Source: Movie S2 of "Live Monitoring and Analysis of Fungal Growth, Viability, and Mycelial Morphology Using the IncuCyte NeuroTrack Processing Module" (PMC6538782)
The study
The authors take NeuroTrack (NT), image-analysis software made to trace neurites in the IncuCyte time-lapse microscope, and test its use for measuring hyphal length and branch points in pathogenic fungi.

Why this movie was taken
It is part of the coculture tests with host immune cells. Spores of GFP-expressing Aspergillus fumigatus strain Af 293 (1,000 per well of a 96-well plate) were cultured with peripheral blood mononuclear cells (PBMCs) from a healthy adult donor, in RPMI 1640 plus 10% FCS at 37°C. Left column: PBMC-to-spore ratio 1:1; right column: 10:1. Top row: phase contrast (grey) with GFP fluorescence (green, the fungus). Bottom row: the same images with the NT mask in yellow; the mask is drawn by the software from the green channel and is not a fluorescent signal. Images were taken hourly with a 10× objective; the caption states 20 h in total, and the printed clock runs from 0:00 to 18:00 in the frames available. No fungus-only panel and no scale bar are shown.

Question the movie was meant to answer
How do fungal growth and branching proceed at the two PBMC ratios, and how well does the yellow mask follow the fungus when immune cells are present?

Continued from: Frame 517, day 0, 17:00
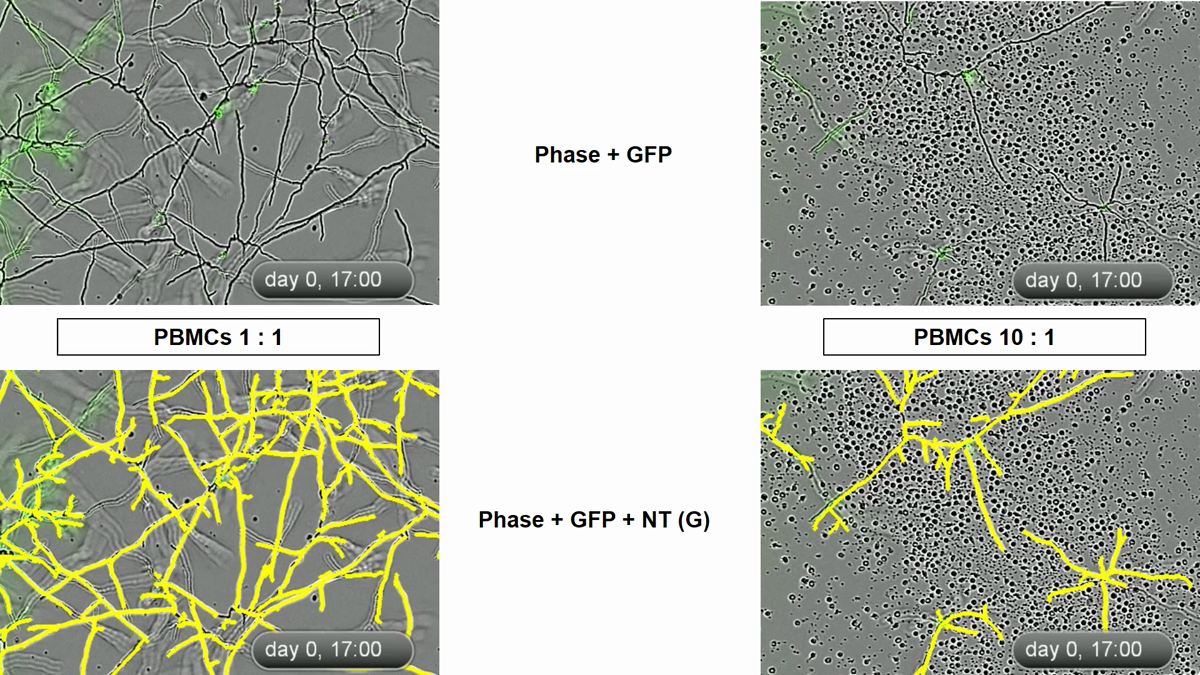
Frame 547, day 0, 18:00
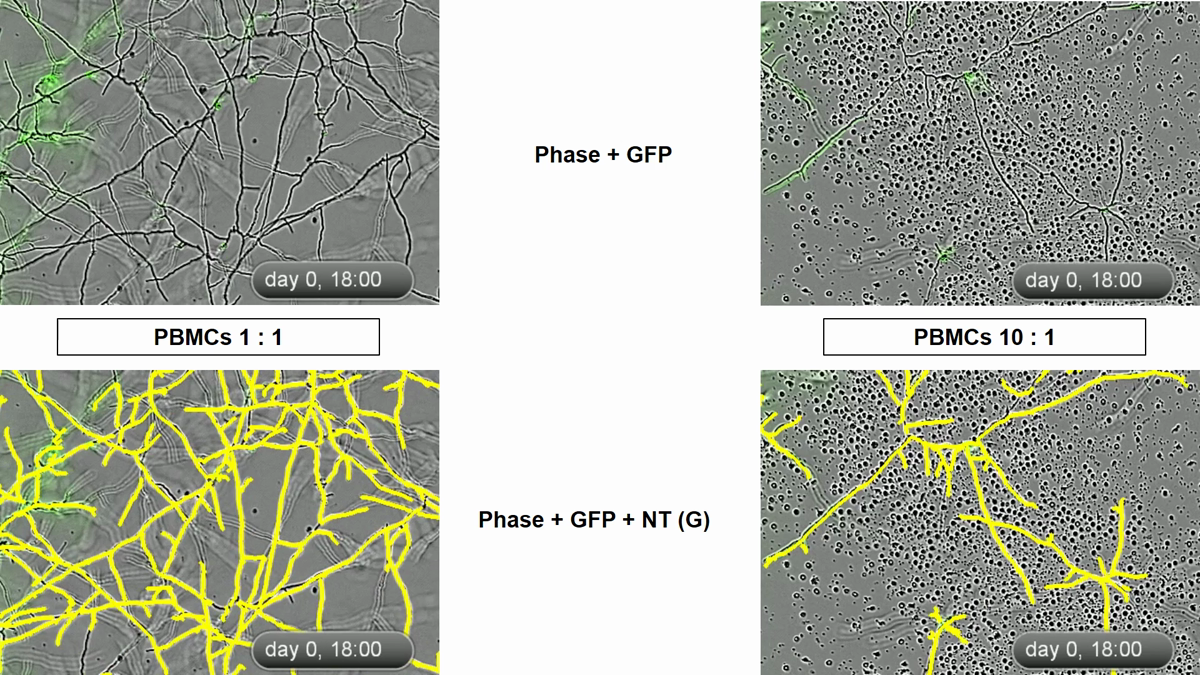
At 10:1, the fungi are now doing what the 1:1 colonies did hours earlier: leading tips extend fast and neighbouring colonies meet. The main hypha's downward branch lengthens by about half, and the lower-right fungus sends an arm across it, though fusion cannot be told from crossing. The main hypha's GFP-bearing left arm runs straight past the edge hypha to the field's edge, so there the two merely crossed. The lower-left fungus spreads a wide fan of defocused hyphae that the mask ignores. Dense PBMCs neither clear nor visibly arrest these tips, which favours late germination over sustained restraint.

At 1:1, infilling continues: side spurs lengthen into arms, and one of the upright hyphae from the lower origin puts out a new side branch that stops at or just short of its neighbour. The mask bridges the two, but fusion is not shown. A PBMC still rests beside the spore of the long hypha, where it has stayed for five hours without halting its branching.

The mask's fork at the left-arm crossing has vanished, supporting a false branch. At 1:1 masked length rises only about 3% this hour, against about 20% in the hour before, although new arms keep growing; this flattening probably reflects crowding and defocused hyphae it cannot trace, not a biological plateau.

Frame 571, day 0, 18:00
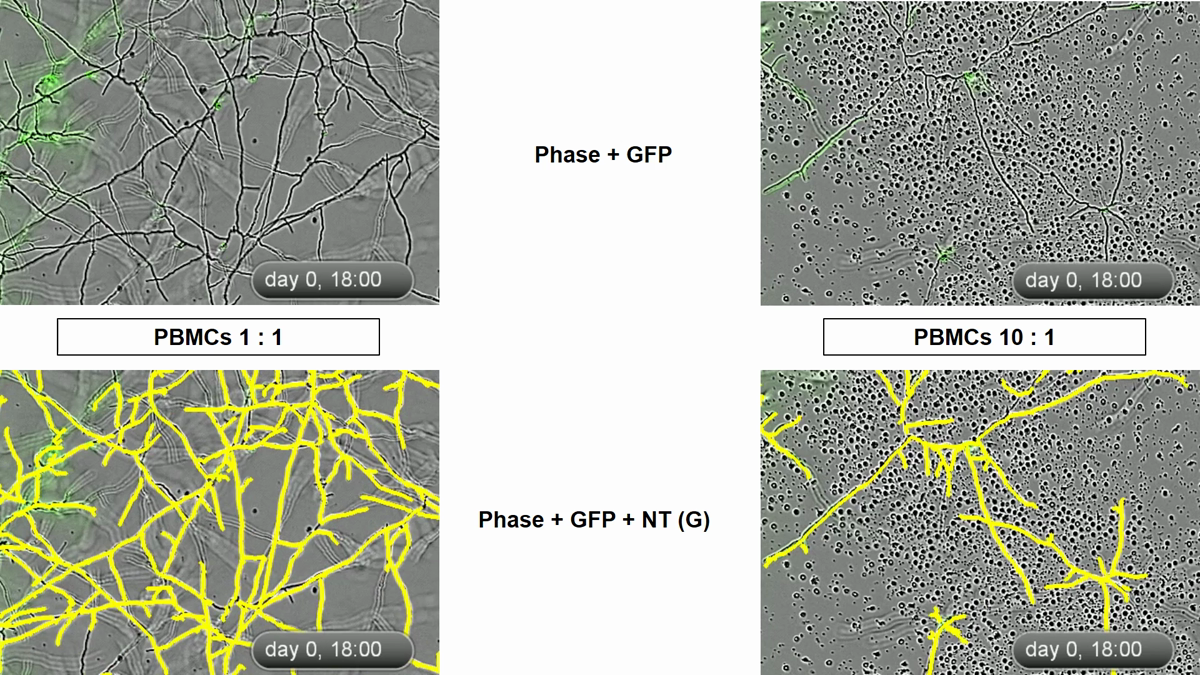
Neither the fungus nor the PBMCs changed here, because the clock stays at 18:00 and every hypha, cell and mask segment is identical. This is a held final image, not another hour of culture, so it is no evidence that growth has stopped or that immune cells have arrested the tips.

The end state at 1:1 is a multilayered mycelium, and at 10:1 a few smaller colonies still spreading among dense PBMCs. Delayed germination probably explains much of that gap, but one field per ratio and no fungus-only well leave early restraint by monocytes or uneven spore settling possible.

Many sharply focused hyphae are traced although they show little visible GFP, while some GFP-bearing, blurred ones at 1:1 are not. The software may detect GFP too faint to see in this display, so visible brightness is a poor guide to hyphal viability or biomass.

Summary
*Aspergillus* conidia swell, polarize, and grow by adding membrane and wall at hyphal tips; lateral branches multiply those tips, so the mycelium expands at an accelerating rate. At 0:00 neither well contains hyphae. The 1:1 conidia, some of which land only by 3:00, swell visibly before they polarize. The first germ tubes appear by 6:00 at both ratios, as reported for this strain in the same medium type [PMC3021540]. At 1:1 nearly all followed spores have germinated by 7:00 and several are young hyphae by 9:00. Second germ tubes and lateral branches appear by 10:00–12:00, colonies meet by 14:00, and a layered mycelium fills most of the field by 17:00–18:00. At 10:1, one spore keeps pace, but another germinates only by about 11:00 and a third elongates only by 13:00–14:00. PBMCs accumulate there until about 12:00, yet by 16:00–17:00 leading tips advance about as fast as at 1:1, and colonies meet by 18:00. PBMCs therefore do not visibly stop established hyphae. Monocytes may have delayed germination, but slow spores would look similar. The last frame is held at 18:00; tips were still extending just before it.

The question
Partly answered. Fungi grow and branch at both ratios, but at 10:1 most start later, fewer origins are seen, and they cover much less area (9:00, 14:00, 17:00, 18:00). Late tip speed is similar, so the gap probably comes from timing and spore number more than from slower extension. One field per ratio, few fungi at 10:1 and no fungus-only well prevent attributing this to PBMCs. The mask follows isolated, focused hyphae well at 9:00 and most of the network at 14:00, even among PBMCs. It misses the onset of germination at 6:00, because its patches already exceed spore length; at 0:00 patches on cell clusters at 10:1 are false. Late at 1:1 it nearly stops rising (about 3% from 17:00 to 18:00) while hyphae still grow, because blurred ones are missed. Crossings, loops, bridged gaps and changing spurs make branch counts less trustworthy than length. Accuracy cannot be quantified without manual tracing.

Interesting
1. PBMCs do not mass along hyphae at either ratio; at 10:1 they are at most slightly denser beside hyphae than farther away. Yet at 1:1 a PBMC stayed beside the spore of one long hypha from 13:00 to 18:00 without stopping its branching. Recognition or adhesion may be weak, monocytes too few, or contact ineffective. I am moderately confident of the pattern, not the cause. Monocyte labelling, with purified monocytes or neutrophils for comparison, would test this.

2. Visible GFP is strongest near one edge of the 1:1 field, where background is also high, and at nodes where hyphae rise out of focus. At 10:1 the bright node on the main hypha lies far from its spore, so brightness does not simply mark origins or age. End-on viewing, a tilted fluorescence focus or uneven background could explain it. The pattern is fairly clear, but its cause is uncertain. Confocal stacks with a second cytoplasmic marker and a viability dye would separate these explanations.

3. At 9:00 the 1:1 field holds roughly one PBMC per fungus, but the 10:1 field has over 400 PBMCs around about five fungal origins, far above the nominal ratio. The PBMC number there keeps rising until about 12:00, so lateral drift into this field may add to settling. Local crowding could delay germination by nutrient depletion as well as immunity. The imbalance is clear; its effect is a guess. Whole-well counts and tests with killed PBMCs or PBMC-conditioned medium would help.

